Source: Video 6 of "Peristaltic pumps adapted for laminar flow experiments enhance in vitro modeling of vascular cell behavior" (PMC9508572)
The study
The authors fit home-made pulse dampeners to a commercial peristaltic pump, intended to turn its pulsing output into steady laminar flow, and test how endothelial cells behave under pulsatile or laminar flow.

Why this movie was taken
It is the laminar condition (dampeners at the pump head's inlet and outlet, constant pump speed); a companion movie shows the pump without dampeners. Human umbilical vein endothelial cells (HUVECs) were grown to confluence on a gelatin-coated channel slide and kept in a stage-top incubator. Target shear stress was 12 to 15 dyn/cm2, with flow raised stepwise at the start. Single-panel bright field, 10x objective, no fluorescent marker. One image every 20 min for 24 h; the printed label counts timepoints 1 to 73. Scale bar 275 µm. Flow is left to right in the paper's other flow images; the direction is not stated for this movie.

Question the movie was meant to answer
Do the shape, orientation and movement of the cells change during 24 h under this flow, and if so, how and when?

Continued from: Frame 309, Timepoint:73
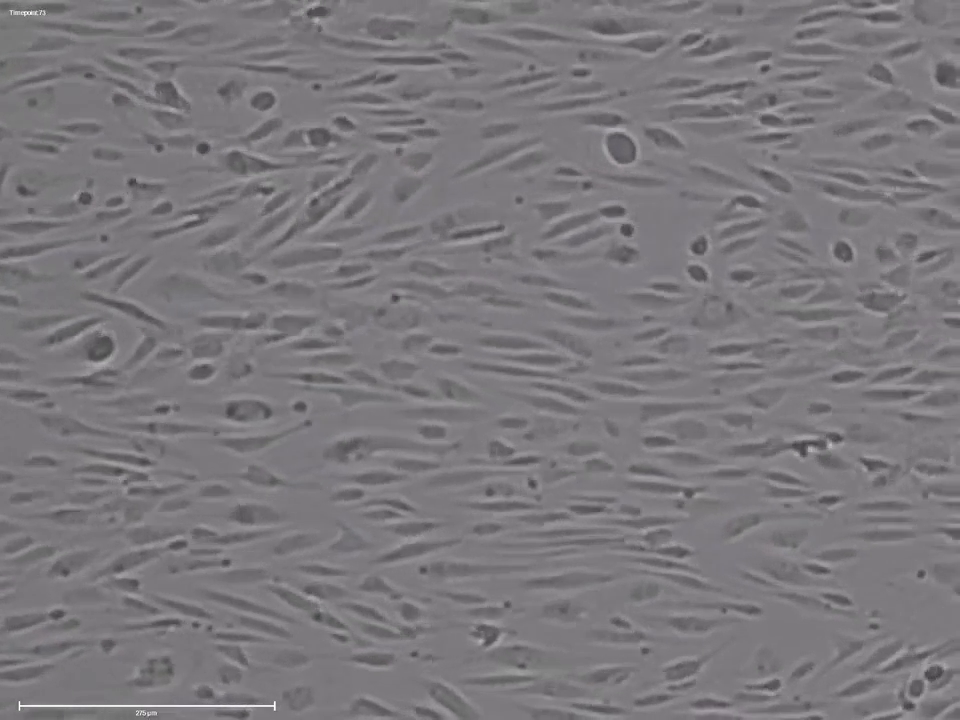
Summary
HUVECs are known to sense shear at junctions, the apical surface and adhesions, then to rebuild actin and set a front and rear. None of these molecules is visible here. At the start (timepoint 1) the cells are compact and share no axis. Within the first hour a leftward bias appears (about 6 µm per hour), and by 5–6 h (timepoint 17) it levels off at a typical 16 µm per hour, which lasts to 24 h. Some cells cover over 40 µm per hour while others stay put or move right, so drift or passive sweeping cannot explain it. Leading protrusions and slowly released tails fit Rac- and RhoA-driven crawling.

Shape takes longer. A modest turn toward the axis begins in the first 2–3 h with little lengthening. The main change falls between about 7 and 12 h (timepoints 21–37): elongated cells within 30° of the axis rise from about 60% to 80%, and the typical length-to-width ratio from about 2.1 to 2.8. By 24 h these reach about 95% and 3.7. Crowding, rounding and respreading interrupt this locally, and an oblique fan persists at 24 h (timepoint 73). No division is clear; the suspected pairs mostly prove to be neighbours meeting or rounding up.

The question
Yes, shape, orientation and movement all change. Compact, unaligned cells (timepoint 1) become partly aligned (timepoint 21), largely aligned by 12 h (timepoint 37) and slender and parallel to the presumed flow axis by 18–20 h (timepoints 56 and 60). Leftward crawling emerges first, from timepoint 3, and persists.

The companion movie without dampeners helps with the cause. There the cells lengthen somewhat but never align, and at 24 h they lean slightly across the axis. They too come to crawl left, but hardly at first, reaching about 12 µm per hour only near 12 h. So alignment is the clearest difference between the two conditions, while leftward travel is shared but delayed.

The cause is still answered only in part. Flow direction is not marked, so upstream migration is an inference, though confluent HUVECs elsewhere polarise against flow at this shear (PMC3798183). There is no static control, the stepwise rise in shear is not timed, and one field per condition, with fewer cells in the pulsatile one, cannot exclude chance or density effects.

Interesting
1. Directed crawling reaches full pace hours before alignment does, and in the pulsatile movie it occurs without alignment. Front-rear polarity and cell alignment may therefore be separate responses; in other work growth factor dose and inhibitors separate them (PMC7960671). I am fairly sure of the order, but not of the mechanism. Bead-marked flow, flow reversal, a static control and live actin with nucleus–Golgi labels would test it.

2. Jams and the oblique fan resist the shared axis. Trailing cells pile into slow ones, turn steep, then mostly realign, so contact forces may override the flow cue. I am confident of the jams but less so of the cause. Traction mapping, with VE-cadherin blocked or seeding density varied, would test it.

3. A few large, rounded, inclusion-bearing or mottled cells last the day without dividing. The first inclusion-bearing cell can be followed through all 24 h, covering about 200 µm at half the typical speed, while the mottled cell right of the first gap covers about 425 µm, so size and rounding alone do not set speed. They could be senescent, polyploid or stressed but still adherent. I am fairly sure of their persistence and unsure of their state. DNA, viability, p21 and senescence-associated β-galactosidase staining would test it.

